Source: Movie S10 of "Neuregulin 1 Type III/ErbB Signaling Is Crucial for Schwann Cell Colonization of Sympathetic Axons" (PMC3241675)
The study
The authors culture superior cervical ganglia from mouse embryos on collagen gels with nerve growth factor (NGF), so that axons grow out of the explant. They film Schwann cells, the glia associated with these axons, and use drugs and a mutant to study their migration, division and death.

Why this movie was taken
It is the aphidicolin condition of a set that also has an untreated control (Movie S6) and an ErbB receptor inhibitor (Movie S8). Aphidicolin blocks DNA polymerases and holds cells in early S phase; it was added at day 3 in vitro. The explant is from an E17.5 embryo. Green is most likely GFP under the human S100 promoter, marking Schwann cells and their precursors; the paper states this line for the control, not explicitly for this file. Single panel, filmed between days 3 and 4 in vitro, one frame every 10 min, 74 frames (about 12 h). Scale bar 100 µm. The white arrows are overlays added by the authors.

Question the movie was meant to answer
How do Schwann cells along sympathetic axons behave when cell division is blocked?

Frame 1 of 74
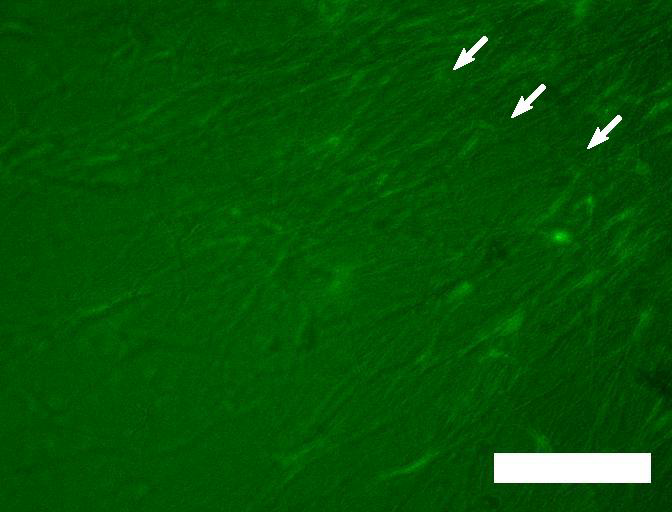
Sympathetic neurons in the ganglion have sent axons out over the collagen, sustained by NGF, and Schwann cells have followed, using those axons as a track. The axons form a fine, nearly parallel grain across the field. Along it lie spindle-shaped cells, tens of micrometres long, whose signal is probably GFP from the S100 promoter, marking the Schwann lineage. They are more numerous toward one side, probably nearer the explant, which lies out of view.

In peripheral nerves, axonal neuregulin-1 acts on ErbB2/ErbB3 receptors on Schwann cells to support survival, division and migration, so glial number is matched to axons. Because these responses share a signal, it is hard to tell whether glia advance by crawling or because proliferation adds cells behind them. Aphidicolin separates the two: it stalls DNA replication but leaves the actin and microtubule machinery of movement untouched directly.

At the start, most labelled cells are stretched along the axons with tapered ends, as expected of attached, possibly migrating glia. One compact, very bright cell stands out. It could be rounding before death, finishing a division begun beyond the S-phase block, or simply be thick or strongly expressing; a single frame cannot decide, nor show whether any cell is moving.

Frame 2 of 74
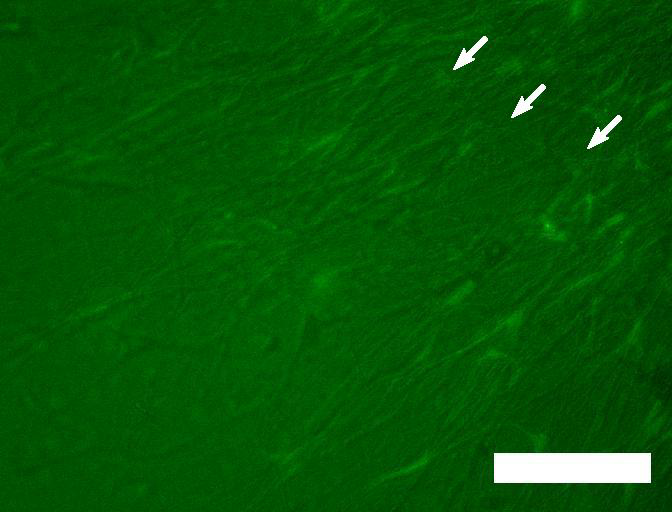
The compact bright cell has changed shape within ten minutes. It is now dimmer and angular, with a small bright spot between two short arms, and its brightest part has shifted about 10 µm. This weakens the idea that it was simply a strongly expressing cell: the signal was probably concentrated because the cell had rounded up, and it has thinned as the cell spread. Re-spreading after a late division would fit, since aphidicolin does not stop cells already past S phase, but so would a motile cell re-extending processes or a dying cell breaking up. Two separate daughters cannot be made out.

Elsewhere, labelled Schwann-lineage cells keep their alignment with the axons. A few look longer or slightly displaced, including a short cell nearby that has lengthened along the axon grain, so their cytoskeleton is probably still remodelling under the drug. Neighbours have barely moved, and one interval with slight focus changes cannot establish directed migration.

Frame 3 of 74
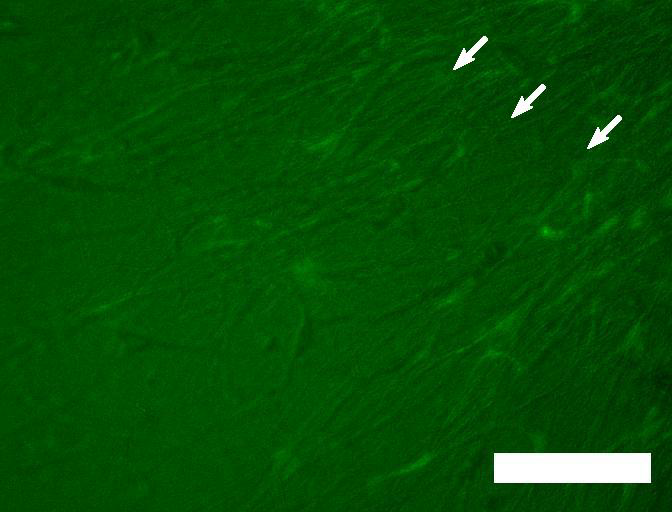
The compact bright cell has not gone on spreading. It has drawn in one of its two arms and gathered into a bright head with a short tail, while its body has stayed within a few micrometres of its earlier place. This weakens the reading of steady re-spreading after division, and there is still no pair of daughters. Repeated extension and retraction by a poorly anchored or probing cell fits better, though early blebbing before death remains possible. A small neighbour also seems to have lost a side branch and become a single short rod.

Near the middle of the axon field, a labelled cell has shifted about 6 µm along the axon grain, away from the presumed explant side. If real, this is migration without division, probably driven by actin-based protrusion and adhesion to axons, which aphidicolin does not directly block. A blurred cell nearby appears displaced further, but focus has changed and its identity is less certain. Most other cells hold position, so movement is individual, not a collective advance.

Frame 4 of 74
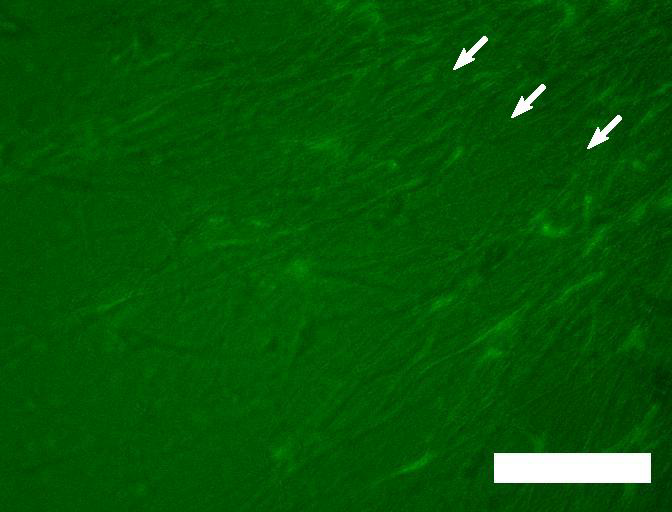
Schwann-lineage cells are already crawling outward along the axons under aphidicolin, not only reshaping. The short labelled cell in the middle of the axon field has moved another 6 µm or so away from the presumed explant; it has gone the same way in every interval, about 17 µm in half an hour, so this is sustained travel without division. A cell closer to the explant does the same and faster, gaining about 12 µm in the last ten minutes and about 24 µm in all.

Two neighbouring cells on the explant side reshape instead. The broad, triangular cell has narrowed into a spindle along the axons, with a long thin process leading outward and its body only about 6 µm from where it started. The cell beside it has lost a curved side process nearly 20 µm long and become compact. Keeping axon-aligned extensions while withdrawing off-axis ones fits contact guidance, probably through adhesion to axons and actin-myosin contraction.

The compact bright cell is still in place, now curved, with neither fragments nor daughters visible. Its persistence slightly weakens the idea of imminent death.

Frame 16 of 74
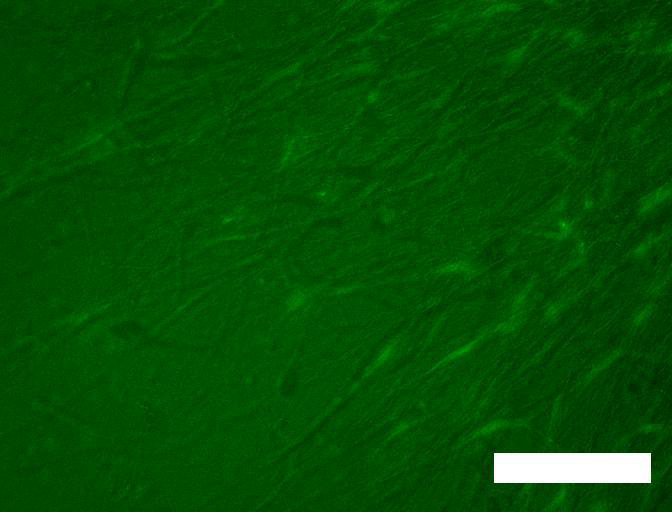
Over two hours, Schwann-lineage cells travel long distances along the axons away from the presumed explant, and none is seen to divide. The short mid-field cell is now about 66 µm from its starting point: it crawled, stopped for about 50 minutes, then gained some 27 µm in the last half hour. The faster cell nearer the explant crawled about 60 µm in 70 minutes, at best about 70 µm per hour, and then stalled behind the long spindle. That spindle is itself about 30 µm farther out, though it barely advanced in the last half hour. Whole bodies move, in bursts, so these cells are probably crawling by protrusion, adhesion and contraction, which continue with DNA synthesis blocked.

Other cells probe without advancing steadily. The compact bright cell remains within about 10 µm of its earlier place and is now star-shaped, with several short arms; its survival makes imminent death less likely and fits a cell testing several contacts. Near the middle, a blurred cell with a long process has shifted back and forth across the axons. A cell nearer the explant changed from triangular to a bar lying across them, so axonal guidance is not absolute.

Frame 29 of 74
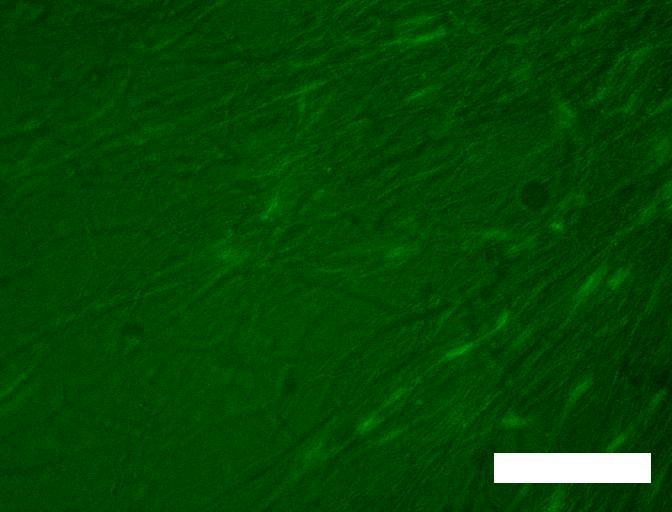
Schwann-lineage cells go on travelling along the axons under aphidicolin. The mid-field cell followed from the start now leads a file along one bundle, about 140 µm from its first position. Behind it, smaller cells slid one after another past the bright spindle, which scarcely moved; one then advanced nearly 40 µm in the last half hour with another close behind. Cells that pass a stationary neighbour are crawling individually, pausing and restarting, rather than being pushed by newly made cells. One mid-field cell is also moving steeply across the main grain, possibly on a crossing axon.

Nearer the explant, two separate spindles came together, blurred into a two-lobed form, and then lay parallel as their spacing grew from about 10 to 18 µm. They were distinct before they met, so they are neighbours sliding past each other, not daughters.

The star-shaped cell drew in its arms and shrank to a spot about 6 µm across, while a thin labelled body beside it crept off outward. A spot that small could be a dying cell, or a remnant shed by a cell that moved on.

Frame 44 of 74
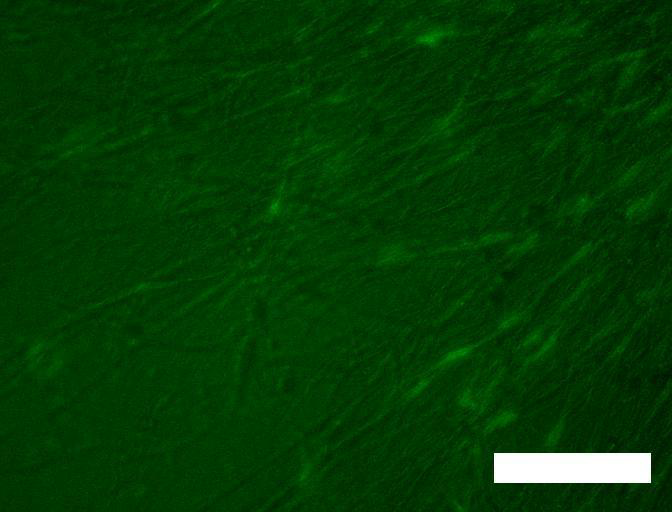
Some Schwann-lineage cells are now rounding up and disappearing without dividing. Near the explant, the second cell of the parallel pair became a very bright sphere about 8 µm across within ten minutes, stayed round for roughly 50 minutes, then vanished between one frame and the next while a spindle beside it stayed bright. No daughters appeared; in the untreated control (Movie S6), such spheres split into two cells within about 10 to 30 minutes. Death with detachment is the likeliest reading, though no death marker reports it. The small spot left by the star-shaped cell vanished equally abruptly at the start of this period. Farther out, an elongated cell collapsed into a bright compact body about 40 minutes ago and is still there.

Survivors keep moving. The other member of the pair crawled nearly 50 µm outward. The file has stalled, and its leading bright cell blurred and was lost from its place. One long spindle has resolved into two bodies about 40 µm apart, joined by a thin strand; a second cell had drawn up behind it and overlapped it earlier, so they are neighbours parting, not daughters. Beside the file, a small compact cell spread into a broad, branched form within about 20 minutes.

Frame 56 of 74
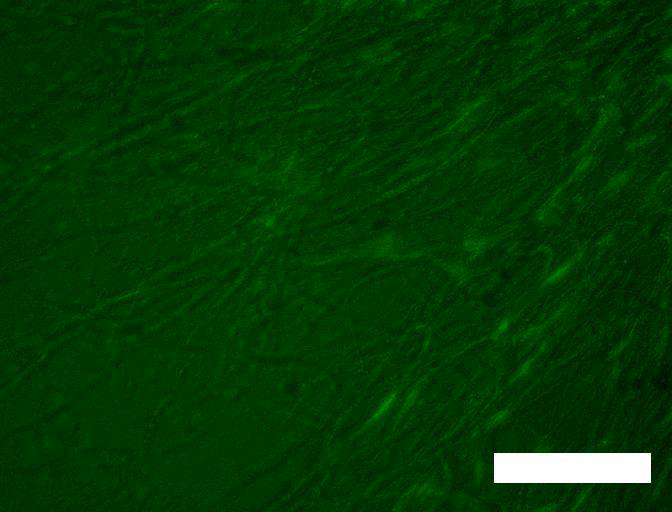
Schwann-lineage cells are still crawling along the axons nine hours into filming, with no division seen, and another has been lost. The elongated cell that had collapsed into a bright compact body vanished within a single ten-minute interval, leaving no daughters, which again suggests death or detachment.

In the file, two cells that were distinct two hours ago drew together into one bright body, then separated again into parallel spindles, so the newly visible spindle is a neighbour coming out of overlap and not a daughter. The bright one in front advanced about 17 µm in the last half hour as it changed from broad and forked to narrow. It has covered either about 25 or nearly 60 µm since the stall, depending on which of the two it is; either way the stall was a pause.

Travel is not always outward. The cell beside the file that had spread into a branched form drew into a narrow body and crawled nearly 40 µm back toward the presumed explant in 90 minutes, so blocking division leaves reversals possible too. A curved process appeared beside a spindle farther back, crossing the axon grain, so cells still probe off-axis. The bright mid-field cell shifted only about 10 µm and lost its visible process.

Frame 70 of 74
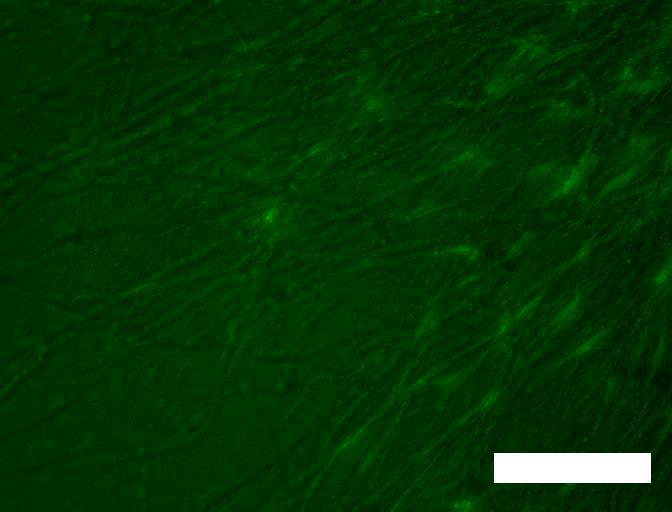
Schwann-lineage cells are still migrating without visible division after more than eleven hours, and another is lost. In mid-field, a cell with long processes rounded up within about ten minutes, became a blurred, grainy disc nearly 20 µm wide, persisted for about an hour, and then vanished in one interval while neighbours and the axon grain stayed sharp. No daughters appeared. Its abrupt loss resembles the earlier rounded cells and fits swelling or lifting off, probably with death, although its blur means it lay partly out of the focal plane.

The leading bright cell of the outward-bound file now sits about 30 µm farther along its bundle, but barely moved in the last half hour, so its travel is again episodic; the spindle beside it has thinned to a fine strand. Behind it, more labelled bodies are distinct. At least one is an arrival: the surviving member of the earlier parallel pair, which crawled about 30 µm more in this period. No cell was seen splitting.

The small bright cell farther out kept its position and brightened, fitting a stationary, attached cell. Near the explant, a long spindle became shorter and thicker, probably by contracting its processes, while a neighbour held a hooked shape.

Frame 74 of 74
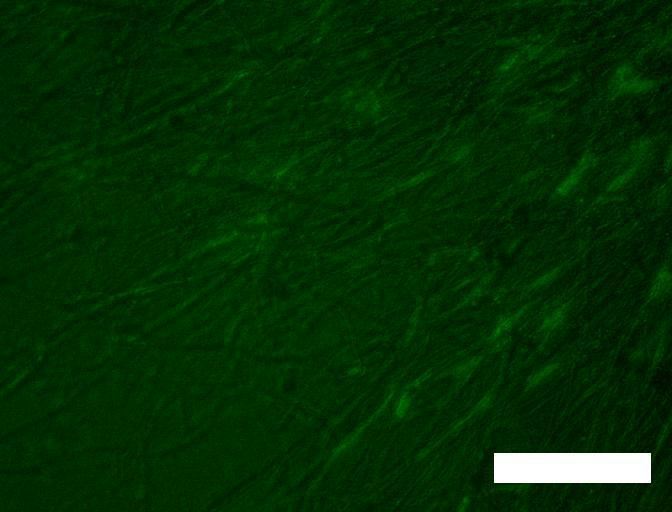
Schwann-lineage cells end the twelve hours still crawling outward along axons, with no division visible. On the explant side, one spindle travels about 35 µm over 40 minutes, moving in every interval and fastest in the last. A thin neighbour advances nearly 30 µm, its body following the line of its long leading process. These are clear body displacements, probably powered by actin protrusion and myosin contraction. A third cell between them broadens and moves only about 12 µm, so neighbours still act individually.

The leading cell of the outward-bound file extends thinly but gains less than 10 µm. Beside it, a thin strand pulls back toward the explant: its end retreats for 40 minutes while the cell shortens and brightens into a compact body. This is retraction, not a new cell; whether it reverses its crawl or begins to round up is still open.

The small distant cell and the hooked cell dim over the last frames although the axon grain stays sharp, so they may be in decline or leaving the focal plane. Migration of cells already out on the axons therefore does not appear to need ongoing division, although this movie alone cannot verify the S-phase block or reveal any slowing relative to control.

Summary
Sympathetic axons, sustained by NGF, provide aligned tracks for Schwann-lineage cells. In peripheral nerves, axonal neuregulin acting on glial ErbB receptors couples survival, division and migration. Aphidicolin should remove division while sparing the actin, myosin and adhesion that drive crawling.

From the first half hour (frames 1–4) two cells crawled outward, 17 and 24 µm. One was followed for 5 h (frames 1–31) over about 160 µm, with a pause of nearly an hour; the other covered about 85 µm in 100 minutes (frames 1–11), peaking near 70 µm per hour. By 4 h 40 min (frame 29) a file was travelling along one bundle, its cells sliding past a stationary spindle. The file stalled around 7 h (frame 44) and moved again by 9 h (frame 56), while one cell beside it crawled back toward the presumed explant. In the last 40 minutes one spindle travelled about 35 µm and a neighbour nearly 30 µm.

No division was seen. Four labelled cells or bodies compacted and then vanished within one interval, without daughters, at frames 30, 37, 46 and 70. General dimming, probably bleaching, limits counts of cells.

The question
With division blocked, Schwann-lineage cells keep reshaping and migrating along axons, mostly outward, individually and in bursts. Migration is well supported by cell bodies followed frame by frame from the start. The absence of division is also fairly strong: in the untreated control (Movie S6), at least ten cells round up and split into two within about 10 to 30 minutes, an event easily seen there and never seen here. Pairs that looked like daughters here could mostly be traced back to separate cells that overlapped and parted. The S-phase block itself is not verified, and the fields are not matched for cell density.

Some cells are probably lost: those that rounded disappeared while neighbours stayed visible, which focus alone explains poorly, but no marker reports death and I have not measured how often cells vanish in the control. The conclusion concerns cells already on the axons. In the same kind of explant, aphidicolin given from day 0 left hardly any Schwann cells along the axons (PMC3445819), so earlier division is probably needed to supply the migrating population. Whether aphidicolin slows migration still requires matched tracks against the control, and ErbB dependence requires Movie S8.

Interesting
1. Cells on one bundle pause and restart while neighbours pass them (frames 8–13, 19–24, 30–44), and one reverses (frames 47–56). Local adhesion or contact between glia might gate movement. Pausing is fairly certain, its cause unknown. Track sparsely labelled cells with actin and adhesion reporters, and compare pause lengths with control.

2. Some cells cross the main axon grain or extend processes across it (frames 16, 29, 56). They may be sampling crossing axons or the collagen. The orientation is moderately certain; the substrate is not. Label axons in a second channel and image in three dimensions.

3. Cells that round up here vanish instead of dividing (frames 32–37, 40–46, 64–70; also the small spot lost at frame 30). Replication stress or lost axon contact could cause detachment and death, or a few cells may start mitosis and fail. The disappearance is fairly certain, its cause unknown. Add a live caspase reporter and a nuclear marker, acquire focal stacks, and count the same events in the control; EdU and phospho-histone H3 would also verify the block.

